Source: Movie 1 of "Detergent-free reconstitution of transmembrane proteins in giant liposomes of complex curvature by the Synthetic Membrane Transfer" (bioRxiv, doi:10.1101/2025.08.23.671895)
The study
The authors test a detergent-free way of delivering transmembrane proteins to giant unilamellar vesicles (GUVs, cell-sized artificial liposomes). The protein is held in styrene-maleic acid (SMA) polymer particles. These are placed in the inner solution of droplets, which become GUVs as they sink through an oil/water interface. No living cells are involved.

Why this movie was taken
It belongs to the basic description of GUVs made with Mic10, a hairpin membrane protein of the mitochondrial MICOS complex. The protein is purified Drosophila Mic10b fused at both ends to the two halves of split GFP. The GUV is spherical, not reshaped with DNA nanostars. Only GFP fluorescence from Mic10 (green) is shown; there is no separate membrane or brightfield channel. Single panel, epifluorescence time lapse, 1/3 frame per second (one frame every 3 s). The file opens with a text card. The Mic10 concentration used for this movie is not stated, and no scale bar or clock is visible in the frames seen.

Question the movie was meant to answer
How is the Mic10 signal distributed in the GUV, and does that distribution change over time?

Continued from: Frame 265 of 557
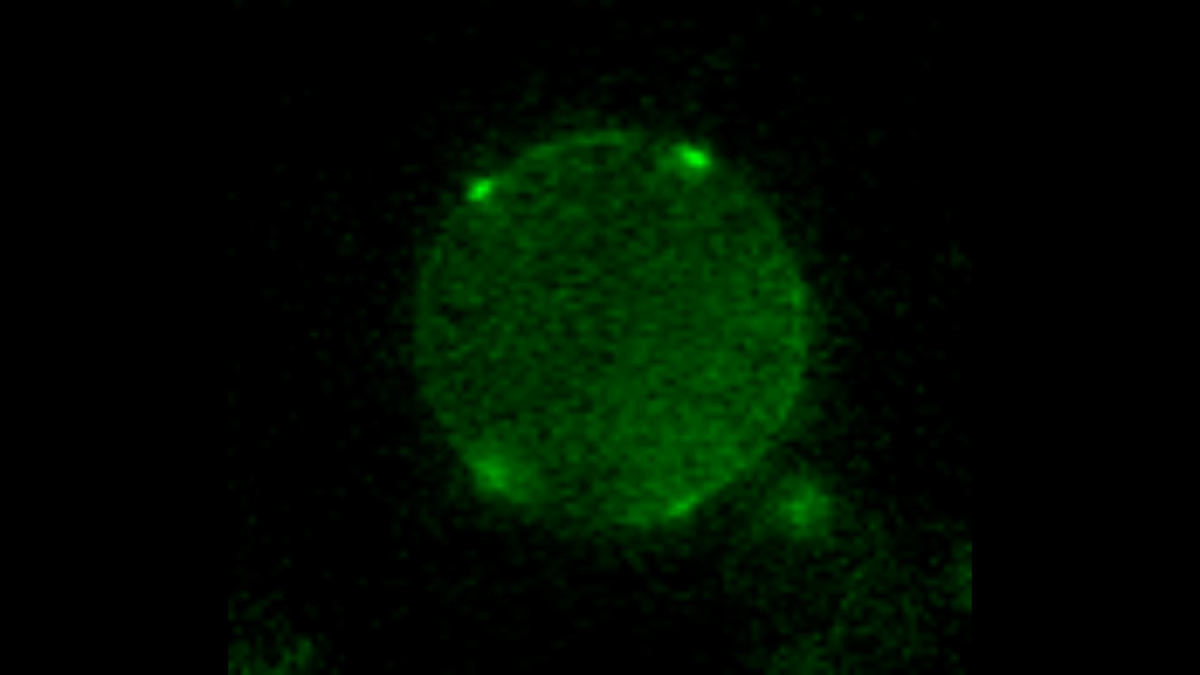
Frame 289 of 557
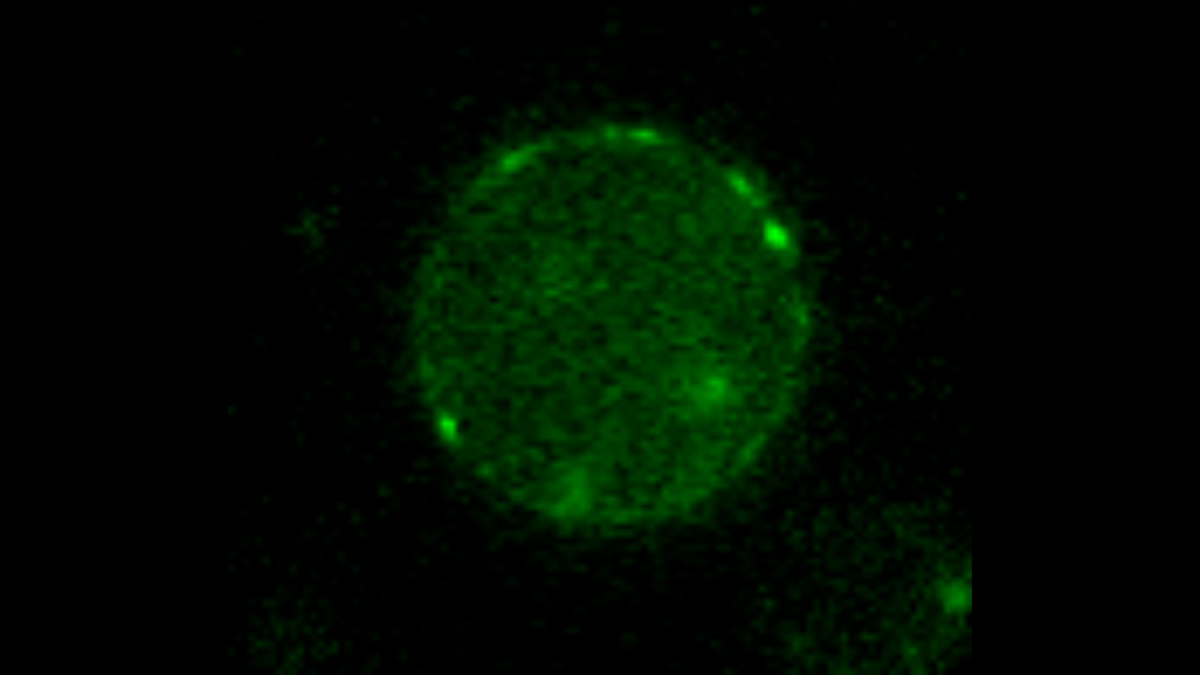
Mic10 clusters keep diffusing along the GUV membrane, and two of them can come close without lasting fusion. Two bright clusters on the upper right membrane, the upper one probably the cluster seen there earlier, draw together until they almost touch. Only one elongated patch is then visible, lower on the right, but two separate spots end near the upper right. They may have overlapped briefly, or one may have left focus and returned. Brief contact followed by separation also remains possible.

A bright spot again appears inside the lower right edge, then shifts slightly inward, broadens a little and dims. A cluster following the curved membrane farther above or below focus could do this, but so could a lumenal aggregate drifting out of focus. The inward shift is small and would carry a membrane cluster only slightly deeper, so this change does not decide between the two.

Several separate clusters persist over these roughly 12 s, with dispersed signal between them and a round rim, so neither coarsening nor large-scale bending is evident.

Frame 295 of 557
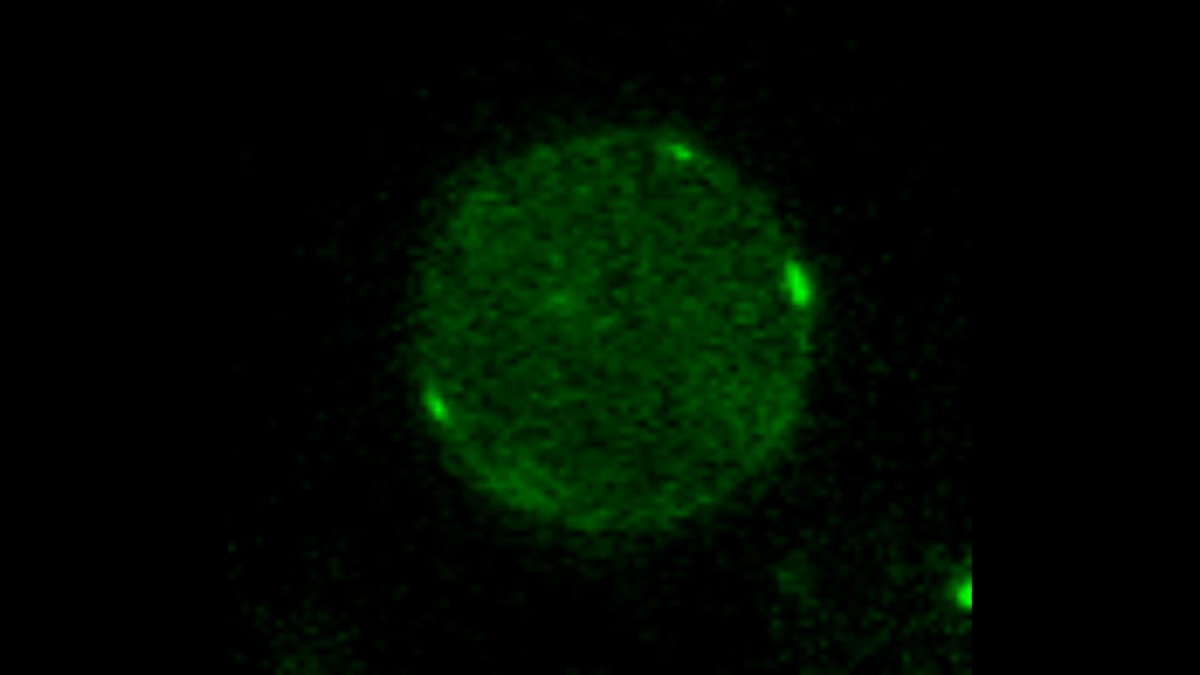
Mic10 clusters shift along the GUV membrane in a way that brings back some whole-vesicle rotation as a possibility. The most direct matches all move clockwise: the lower-left cluster slides up the rim, the top one moves toward the upper right, and the brightest right-hand one moves down, apparently farthest. Even the blurred patch near the bottom reappears farther to the lower left. A small turn with independent diffusion on top would explain this; chance agreement over one step, probably about 3 s, would too.

The two neighbouring upper-right clusters are replaced by one elongated patch lower on the rim. They may have joined or overlapped, but the patch could equally be one cluster smeared by sliding, with its neighbour out of focus or now forming the spot near the top.

The upper-left cluster and the broad interior spot are no longer distinct, probably because they moved out of focus, since dissolving this quickly seems less likely. Dispersed signal persists.

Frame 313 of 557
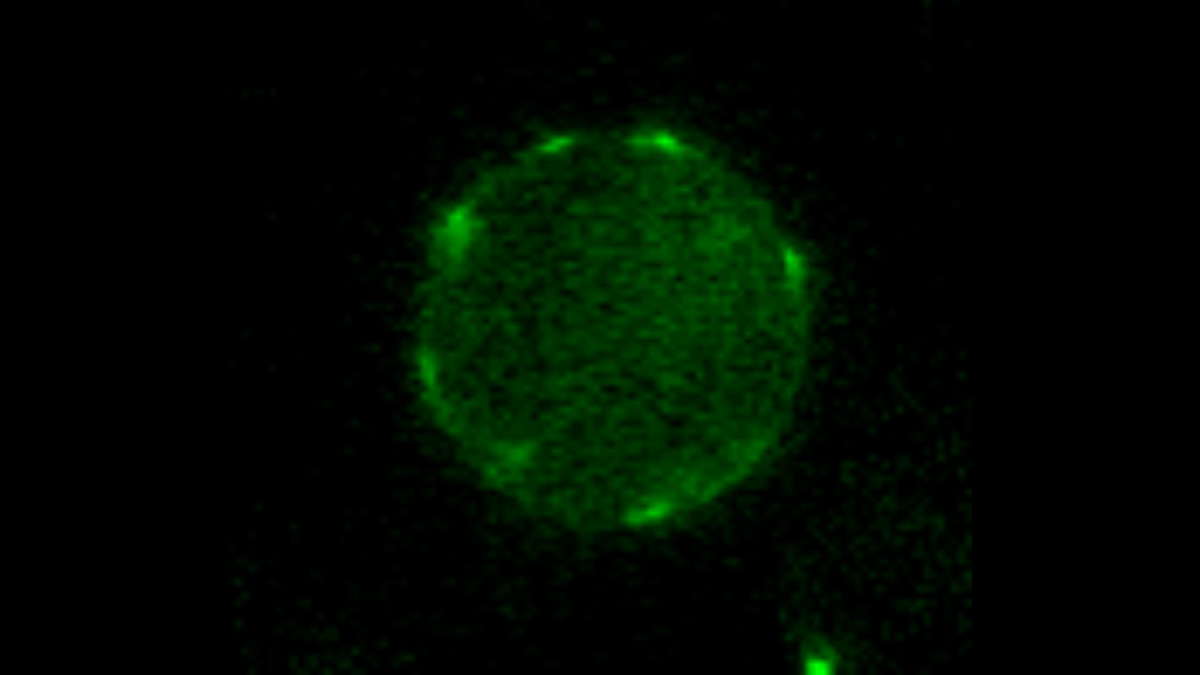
Mic10 clusters keep exchanging between the focused rim and other parts of the GUV surface, and the clockwise turn I raised last time does not continue. The clearest matches first shift counterclockwise by unequal amounts: the lower-left cluster slides down the rim, the right one moves slightly up, and the top one probably moves left and inward. A reversing wobble of the vesicle could contribute, but steady rotation is now unlikely.

Two compact spots also appear inside the outline, both about as sharp as those on the rim. One lies less than halfway from the centre to the edge, where the membrane above or below is far from a focused equator, so it is more likely a particle in the lumen, although off-centre focus could bring that membrane closer to focus. One probably blurs and fades while the other seems to shift, and neither is distinct at the end, so both probably left focus.

Several signals crowd into a broad patch on the right membrane, then only a smaller cluster and faint haze remain, so the crowding leaves no larger assembly there. About seven patches, sharp or blurred, finally lie on or near the rim, which argues against coarsening over these roughly 9 s.

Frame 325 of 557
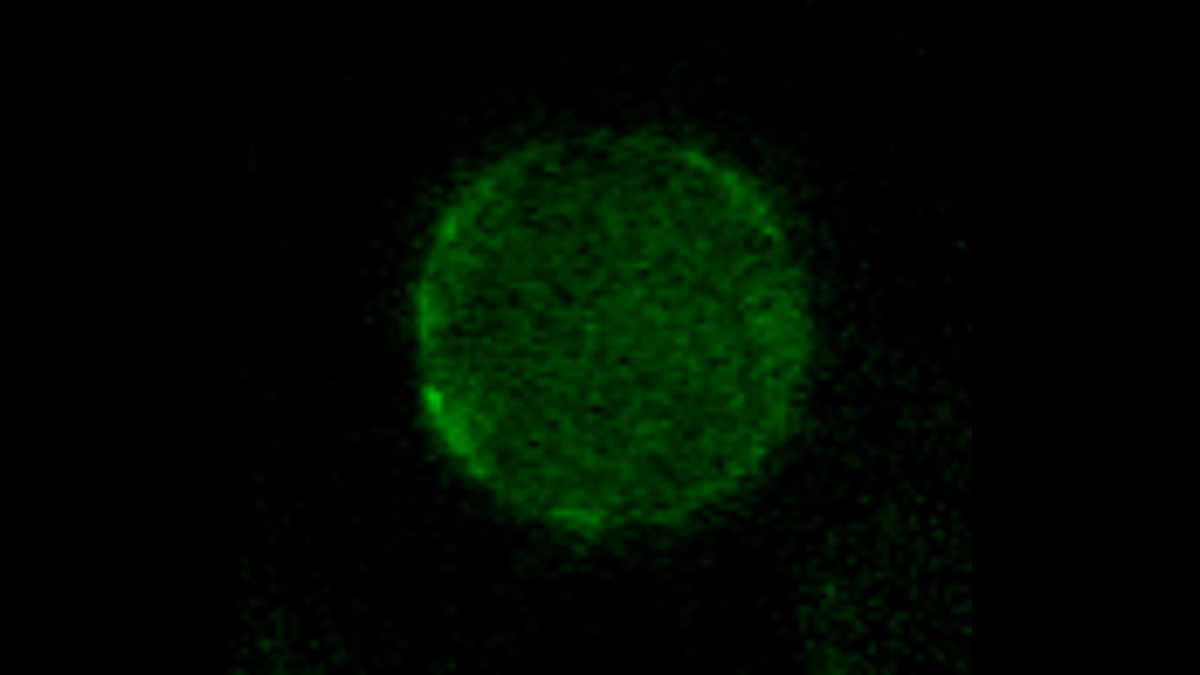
Mic10 clusters keep moving independently along the GUV membrane, and by the end few bright ones remain in focus. At first the top cluster shifts clockwise, while the bottom one probably slides slightly counterclockwise, which simple in-plane rotation cannot produce. The broad upper-left patch is replaced by a sharp arc on the rim, as expected for a cluster entering focus, though the neighbouring small top cluster could have slid in or joined it. The left cluster also appears as a longer arc, either smeared by sliding or lined up with another.

Both arcs then weaken, and an elongated patch lies farther down the left rim, perhaps the left cluster together with the haze that sat just inside it. Because dispersed interior signal persists, bleaching is unlikely to explain the sudden loss of bright clusters. Movement out of focus, or a slight focus shift, is more likely than dissolution within about 6 s, although some dispersal cannot be excluded from this view.

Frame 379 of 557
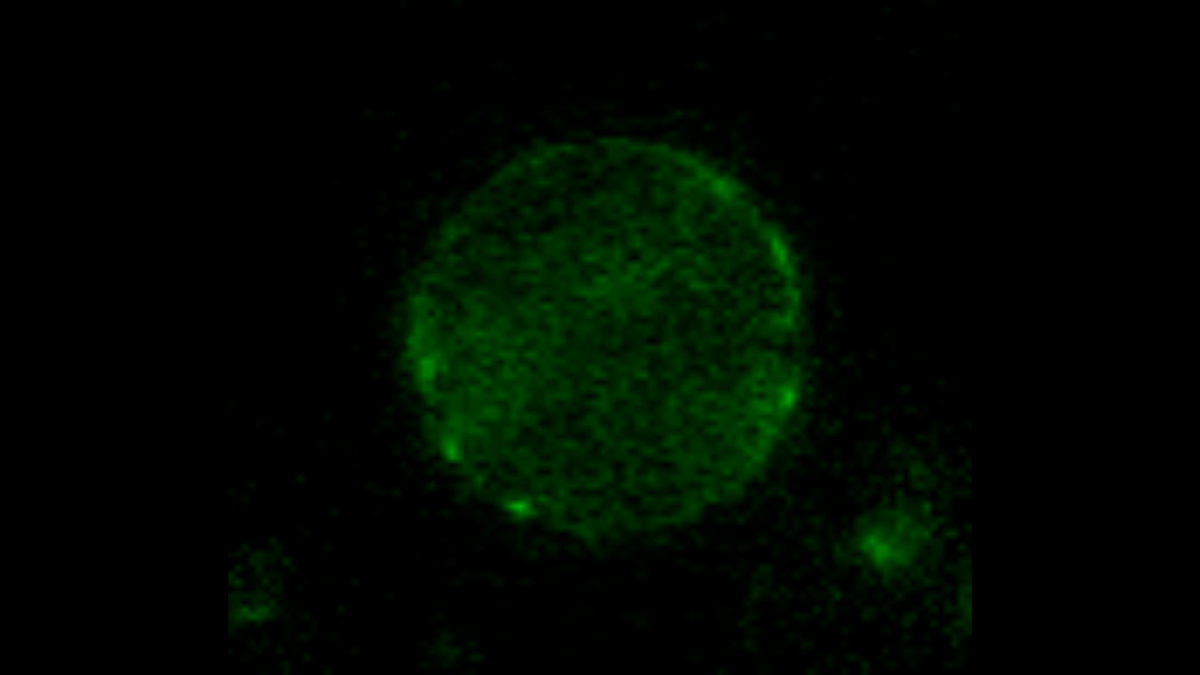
Mic10 assemblies continue to circulate over the GUV surface, and bright clusters soon reappear on the upper left, upper right, lower right and bottom of the rim. Such quick recovery supports my earlier reading that they had left focus and makes wholesale dispersal less likely.

Several clusters then line up along the upper right and right membrane, later appear as one long patch, and end as separate spots and short arcs. Crowding or overlap in projection explains this better than stable fusion, although identities cannot be followed through every step. Inside the lower left edge, a broad haze lingers while neighbouring rim spots change. It is probably one or more clusters on membrane above or below focus, and it finally gives way to fainter haze with small spots on the rim.

After roughly 27 s, about six separate clusters are visible on a still-round rim, with dispersed signal between them. The population therefore keeps rearranging without evident coarsening or large-scale bending.

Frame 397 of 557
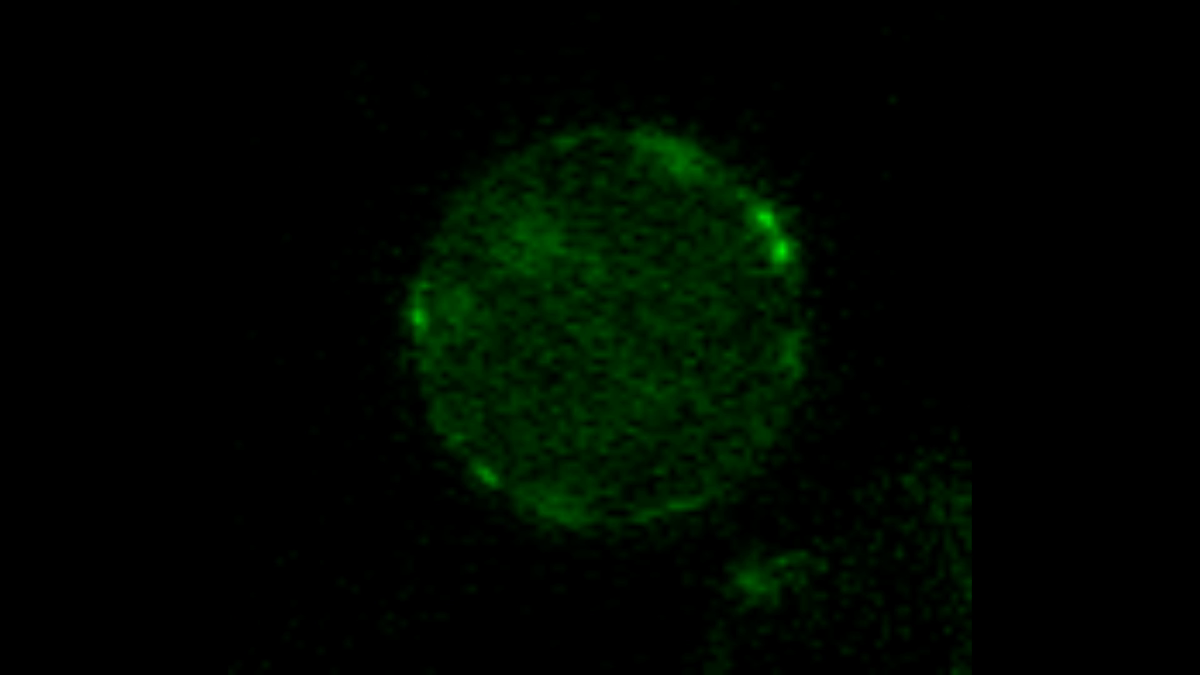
Mic10 clusters are still moving independently over the GUV, and two on the upper right membrane now lie close together without visibly fusing. The gap between two bright spots there first widens slightly, then narrows until they nearly touch, yet both remain distinct. A broad, blurred patch also appears just above this pair, so one of the two could be a third cluster while an original one drifted out of focus.

Meanwhile, the lower-left cluster probably slides counterclockwise toward the bottom, whereas the upper-right approach includes clockwise movement, so simple in-plane rotation cannot explain both. The long lower-right patch is lost and fresh spots appear on the left rim, probably through exchange with membrane above or below focus. A broad haze inside the upper left persists and shifts only slightly between later exposures, as expected for a cluster moving on that out-of-focus membrane, though lumenal protein remains possible.

Over roughly 9 s, separate clusters, dispersed signal and a round rim all persist.

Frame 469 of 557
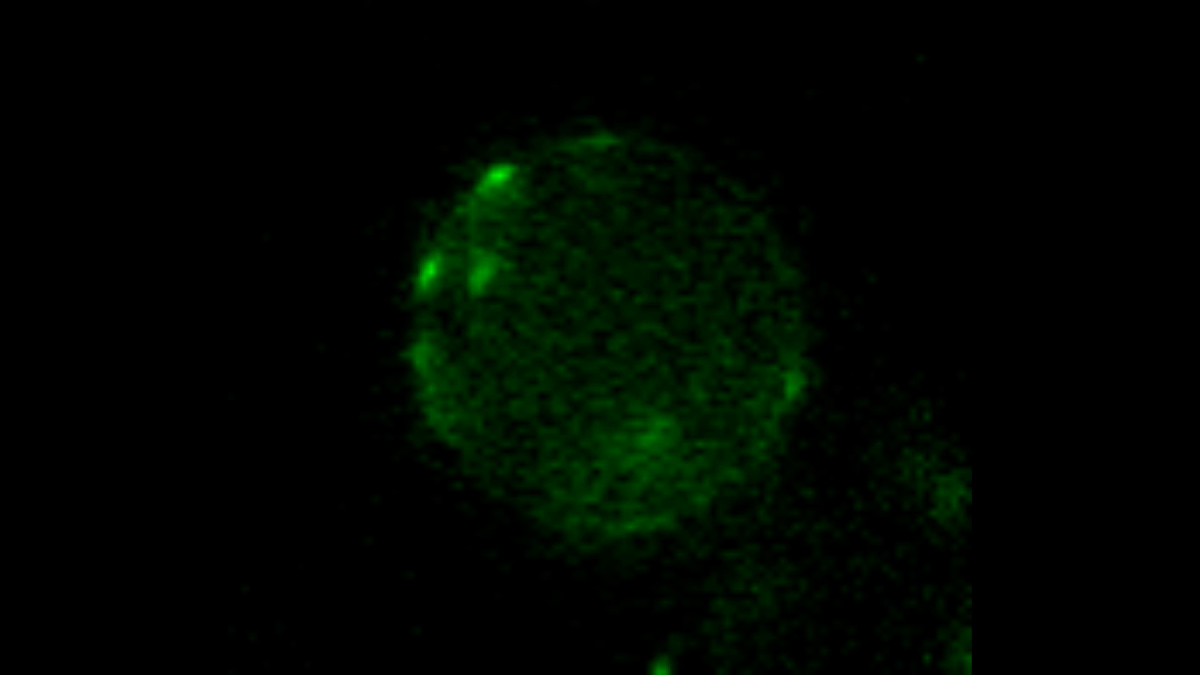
Mic10 assemblies keep redistributing around the GUV, but some may not be in its outer membrane. The close upper-right pair gives way to one bright spot nearer the top and an arc on the lower right rim, so its fate cannot be traced. Compact, sharp spots appear inside the outline, first near the top, then once deep inside on the lower right, less than halfway from the centre to the edge, and finally on the left for several exposures. Between the first two, a haze at a similar distance from the rim as the top one is broad and blurred, as expected for a cluster on membrane above or below focus.

The deep spot is the strongest case against the outer membrane: it is as compact as rim clusters, yet membrane overlying that point is far from a focused equator. It is probably in the lumen or on a small internal vesicle, and the other sharp spots may be too, so my earlier preference for membrane was too strong for them. Off-centre focus could still explain part of the contrast. Compact particles outside also move freely, so GFP-positive material clearly exists apart from this membrane.

After roughly 36 s, separate rim clusters, dispersed signal and a round outline persist, without evident coarsening.

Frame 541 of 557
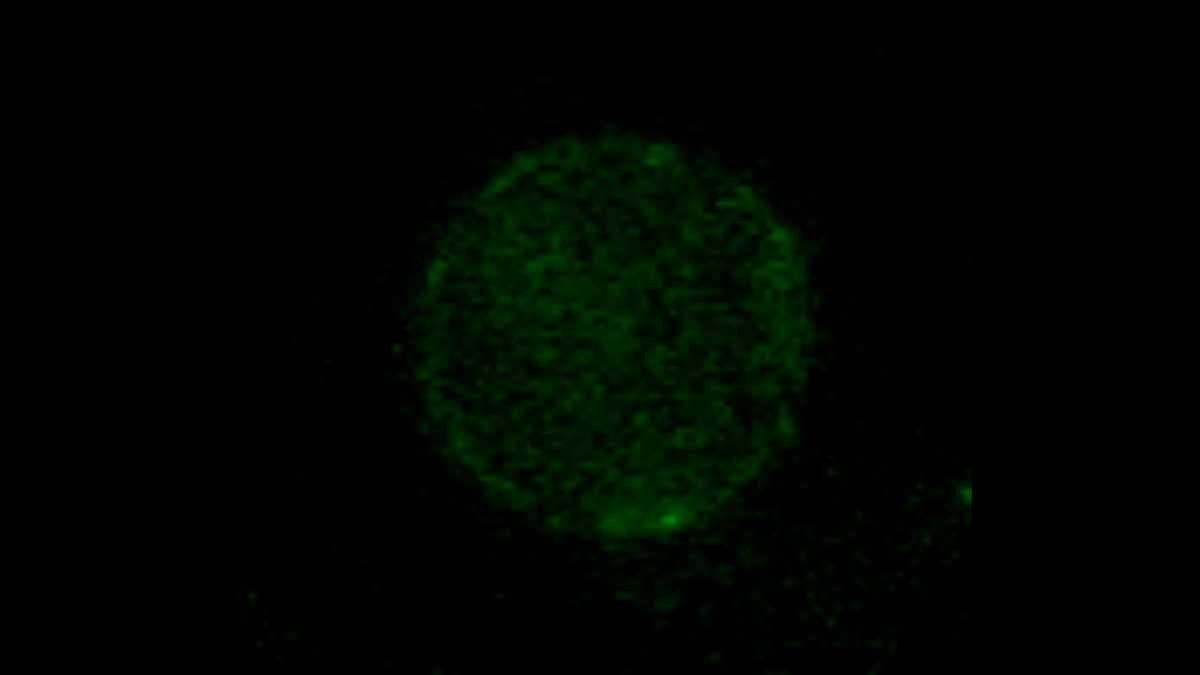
Mic10 clusters keep rearranging on the GUV, and their close encounters leave no lasting larger assembly. An elongated patch on the lower right membrane becomes two separate spots, which then give way to weaker signals along that side. Next, one compact, very bright spot lies between their former positions. It holds slightly more signal than the pair did, so brief fusion or overlap is possible, but it is gone from that stretch within one 3 s step. A bright, elongated spot lies higher on the right 9 s after the compact one, perhaps the same assembly returning to focus. On the left membrane two spots also come close, once almost touching, and are not visible as one larger cluster in the next exposure.

The sharp spot inside the left edge is lost, and broad haze follows there. A cluster moving out of focus on the membrane could explain this as well as the lumenal particle I favoured.

Many small spots then line a sharply focused rim, but by the end bright clusters are scarce. The brightest may lie on the upper or lower membrane; some dispersal is possible. Gradual bleaching cannot explain so sudden a loss. After roughly 36 s, weak rim patches remain on a round vesicle, without evident coarsening.

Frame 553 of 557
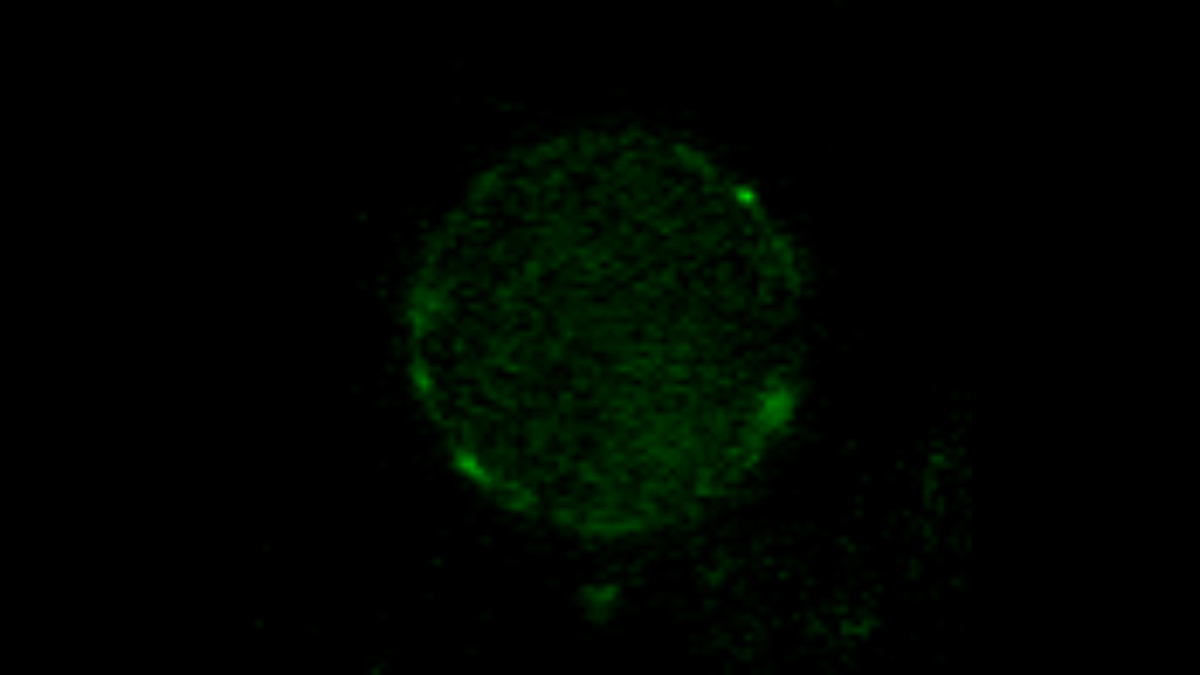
Bright Mic10 clusters return to the focused rim within about 6 s, so the recent scarcity was probably clusters lying out of focus, and the dispersal I allowed for now looks less likely. A bright spot first appears on the right membrane while the bottom cluster stays nearly in place and the broad patch beside it disappears. A compact spot then sits at the upper right and a broader, blurred one at the lower right. Either could be the earlier right-hand cluster, and the broader one may instead come from the haze inside that edge. The weak lower-left patch is replaced by a brighter, elongated one, through movement into focus or arrival of a neighbour.

Over roughly three minutes, Mic10 has remained in mobile assemblies alongside a dispersed pool, without evident coarsening or large-scale bending of the GUV. This supports the authors' diffusing clusters, but GFP alone cannot show whether they are native-like oligomers, or exclude a few lumenal particles.

